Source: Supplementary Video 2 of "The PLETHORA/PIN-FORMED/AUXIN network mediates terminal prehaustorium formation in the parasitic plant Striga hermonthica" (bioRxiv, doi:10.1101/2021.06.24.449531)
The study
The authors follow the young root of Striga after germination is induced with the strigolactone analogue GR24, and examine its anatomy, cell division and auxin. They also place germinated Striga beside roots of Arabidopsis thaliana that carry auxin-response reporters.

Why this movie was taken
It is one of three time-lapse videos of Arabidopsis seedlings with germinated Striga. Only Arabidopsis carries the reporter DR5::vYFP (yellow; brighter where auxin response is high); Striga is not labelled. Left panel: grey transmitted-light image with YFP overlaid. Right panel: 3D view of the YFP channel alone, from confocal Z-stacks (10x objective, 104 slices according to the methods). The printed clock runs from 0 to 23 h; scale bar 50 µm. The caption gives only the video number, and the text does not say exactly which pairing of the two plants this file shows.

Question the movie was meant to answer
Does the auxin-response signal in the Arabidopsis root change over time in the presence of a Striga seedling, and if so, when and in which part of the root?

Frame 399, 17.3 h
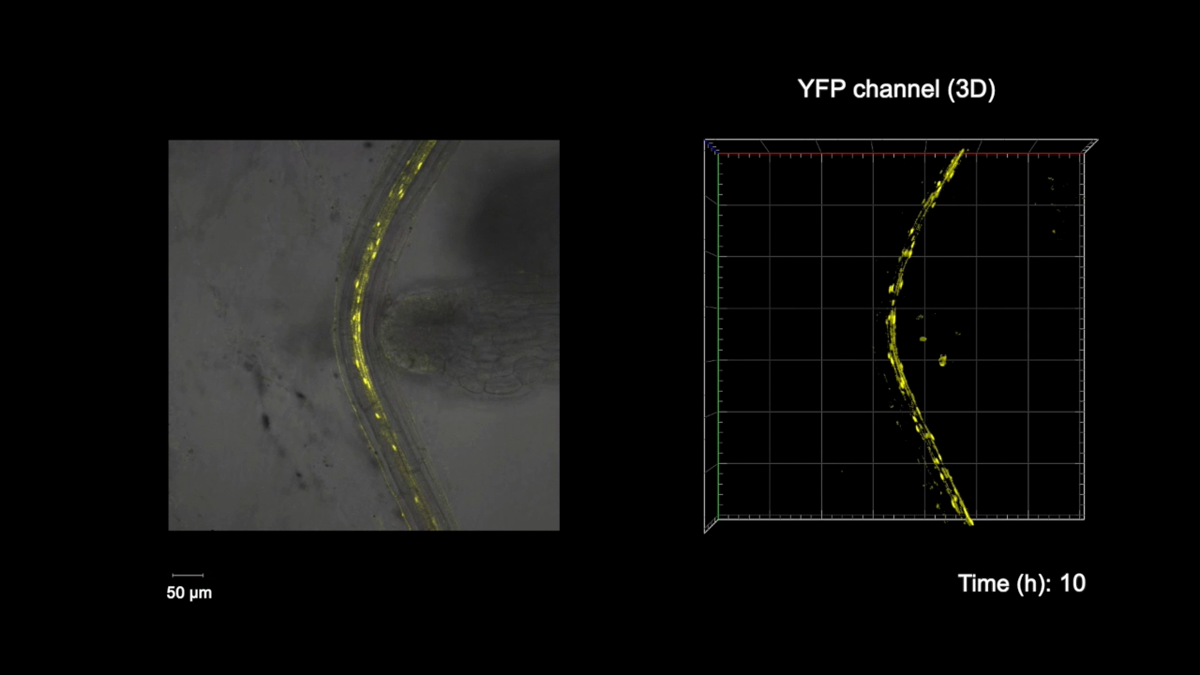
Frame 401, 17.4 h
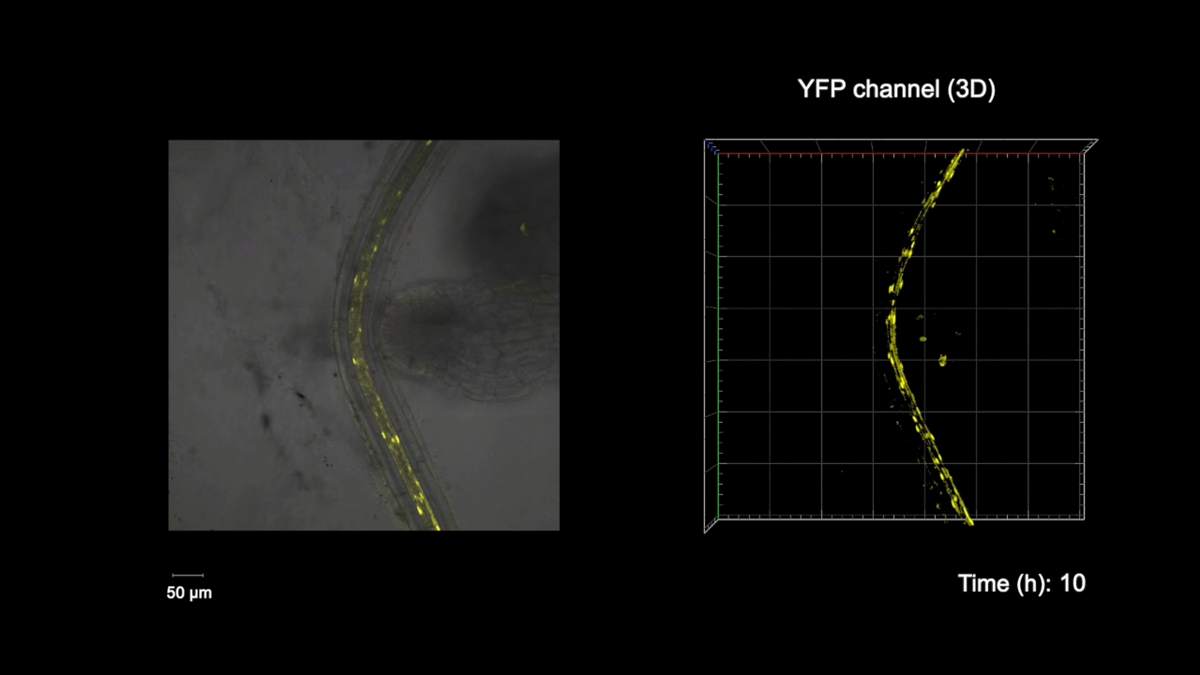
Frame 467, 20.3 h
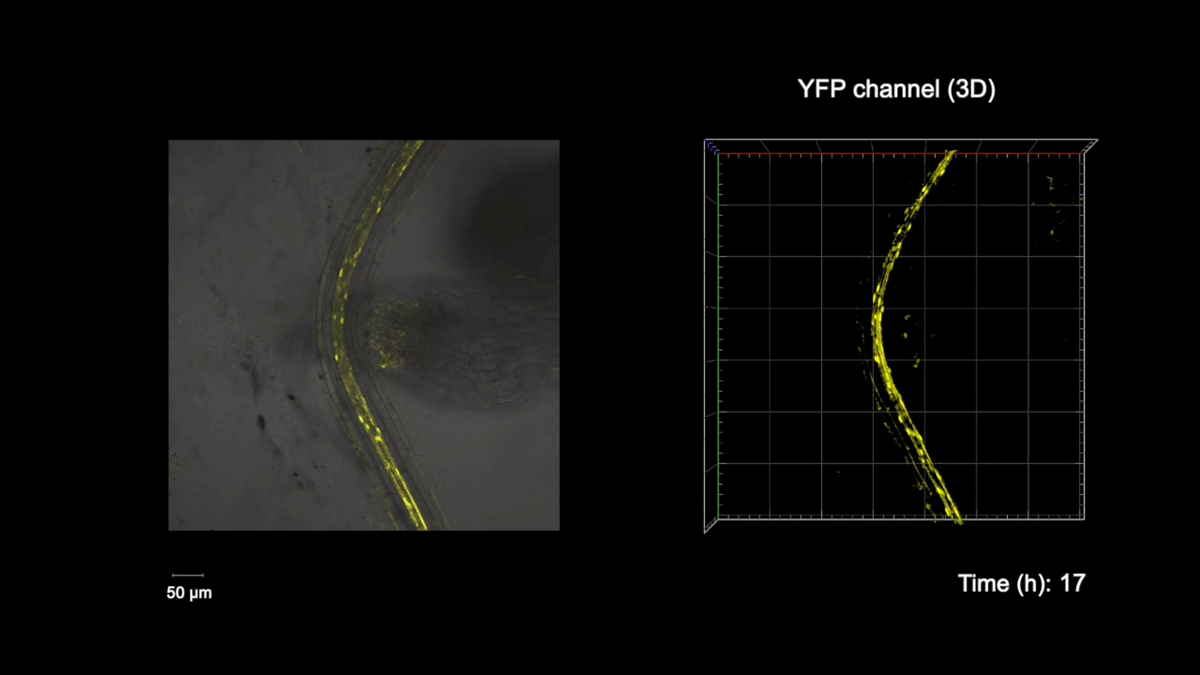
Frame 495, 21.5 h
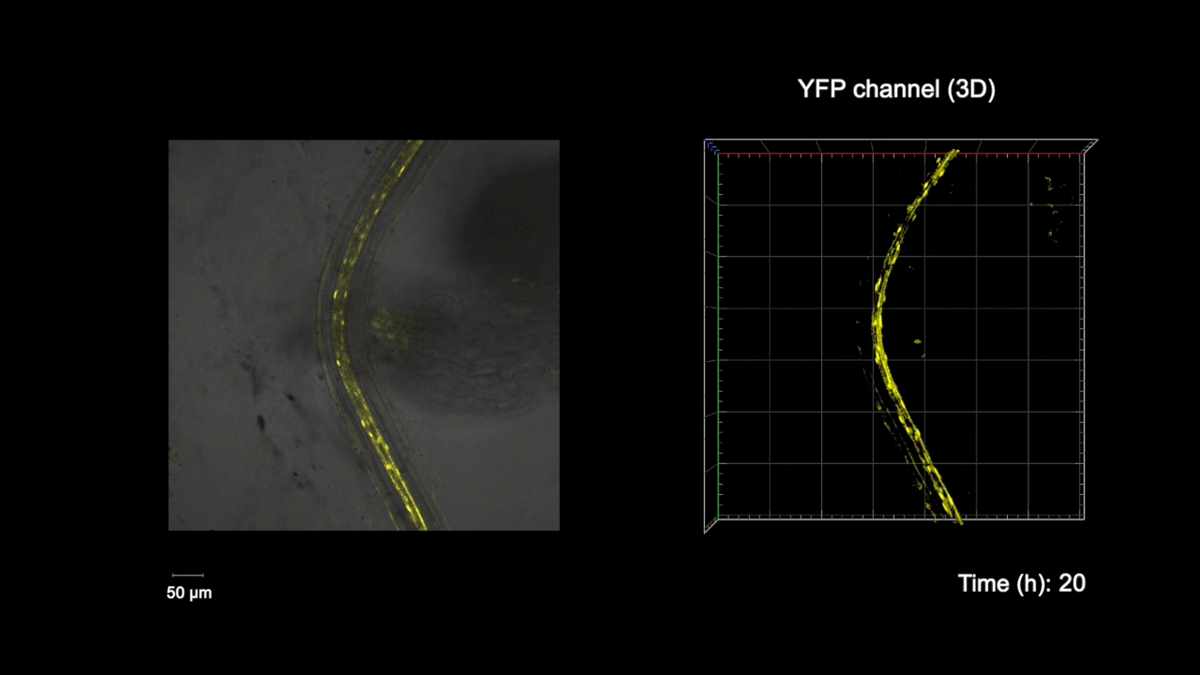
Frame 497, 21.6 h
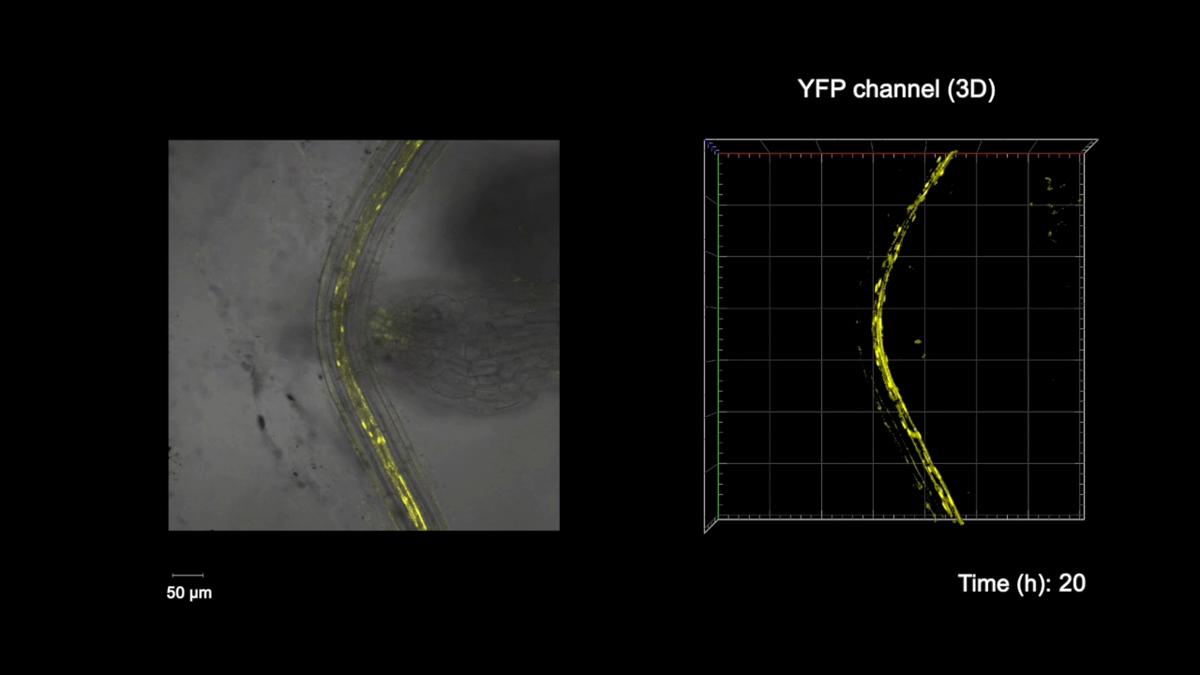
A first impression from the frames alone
Host vascular auxin response rises regionally around the stretch bent by the parasite, then plateaus. Seen: DR5::vYFP files in the 3D view thicken and join at and just below the bend between about 10 and 14 h and stay so to hour 22, while the outer ends of the visible stele change little. It spreads over a few hundred micrometres and forms no tight focus at the tip. Known: DR5 reports transcriptional auxin response with a lag. Inference: auxin transport may be slowed in the bent or compressed stele, bending may raise the response, or Striga may supply a signal. The unchanged ends argue against a global gain change, but altered depth of the bent stretch is not excluded.

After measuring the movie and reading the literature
Host auxin signal brightens where parasite pushes root
In 2 of 3 recordings of a Striga seedling pressing on an Arabidopsis root, and not in the 1 without contact, the rendered auxin-response signal inside the root grew more in the pushed stretch than at its ends, but the display is not quantitative and its cause (bending, parasite auxin or imaging depth) is untested.

The tests that would decide the cause are missing: raw stacks, a constitutive vascular marker with depth correction, an inert rod, and transport inhibition. What follows concerns rendered video only.

Seen: in recording 2 the bend and neighbouring stele end at 2.0-2.4 times their starting signal, the top at 1.08 and the bottom at 1.34. The middle-to-end ratio rises from 1.3 to 2.3, in the same direction at three thresholds. Video 1, re-tracked as the root bows away, goes the same way, 1.12 to 1.85, though patchily. Recording 1, also with contact, only fades. So the gain appears in 2 of 3 contact recordings, probably 2 roots, and in 0 of 1 without contact, where the ratio falls from 1.22 to 0.86.

The first description needs correcting. Brightening began at hour 0, dipped at frames 380-400 and recovered; the reported window opens in the dip, which unlabelled objects share. From the earlier maximum the gain is 1.4-1.6 fold. The 3D panel also runs about 6% late and replays its start from frame 517.

Several measurements go against a biological reading. An unlabelled object at upper right brightens about sixfold over the recording while specks at the parasite tip fade. The left overlay shows no lasting gain at the bend. Bend angle and ratio share a trend (rho 0.88), but their stack-to-stack changes correlate only at 0.31. By 15 h in recording 1 the movie shows no stele signal although Fig. S11C does, so brightness on screen is not proportional to fluorescence. A middle segment falls about threefold without any contact.

For biology: top and bend segments began equally bright and diverged, and a second contact root agrees. Bending is known to localise auxin response to the convex side, and the authors propose auxin secreted by Striga. Contact and bending occur together in both positive recordings, so these cannot be separated.

The paper reports cortical and epidermal changes and says the cortex stays silent in videos 2 and 3; it neither describes nor plots the stele. Its text and the S11 legend disagree on whether this pairing made contact; the images show that it did.

Verdict: regional brightening in the rendering is confirmed with corrected timing and repeats in one further contact movie. The cause is undetermined. I put optics and display at about 40%, bending at 30% and parasite auxin at 20%. If real, it is a new case of a known kind.

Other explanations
Bending raises vascular/pericycle auxin response: about 30%. For: gain centred on the bend; root bows in both recordings with a gain; angle and ratio rise together. Against: stepwise correlation only 0.31; recording 1 has contact and some bending without gain; known effect is one-sided and side cannot be resolved here; no rod control.
Striga supplies auxin (the authors' model): about 20%. For: contact recordings 2 of 3 against 0 of 1 without. Against: no focus at the tip; in the left panel flanks rise modestly on both sides (bottom outer 67 to 92, Striga side 48 to 65).
Slowed transport in a compressed stele: about 5%; flow direction in view unknown, no one-sided build-up.
Chance patchiness of few bright nuclei, or uniform gain/bleaching alone: about 5%; uniform linear gain is excluded as sole cause by the ratio.
Probabilities are my judgement.

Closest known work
Nearest opened: PMC4762386 (Kircher and Schopfer 2015), on the bending hypothesis: local auxin accumulation and lateral roots at the convex side of bends, including bends from obstacles or by hand. Same: bent Arabidopsis root, local auxin response. Left as new: a parasite as the bending object, and gain along ~340 um of stele with no primordium seen. PMC10752351 (Kirschner 2023, same group; opened in part): auxin secreted by Striga is suggested to raise host auxin response; no stele gain in passages read. PMC2602721 (Laskowski 2008): tried, not in the open collection. PMC2613529 (nematodes and host PINs): abstract in search only. No search hit described a host stele gain under Striga (10 searches at most; absence is weak evidence).

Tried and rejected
First segmentation ran past the box edge, discarded. Two earlier video 1 trackings failed as the root moved; replaced by a rotated, per-frame fit, checked by eye. In that fit the segments are fixed along the root axis, so nuclei can shift between them; frames before 30 were left out because the medium was changing. Saturation: almost no pixels >220. Uniform gain alone: rejected. Recording 1: ratio 1.9-2.4 early, then 9.8 and more only when almost no pixels remained, so the display threshold can itself create regional contrast. Outer threads in the 3D view (bottom segment 11 to ~74): the left panel shows smaller rises on both sides, so not claimed as cortical response. Box-edge position as depth gauge: insensitive.

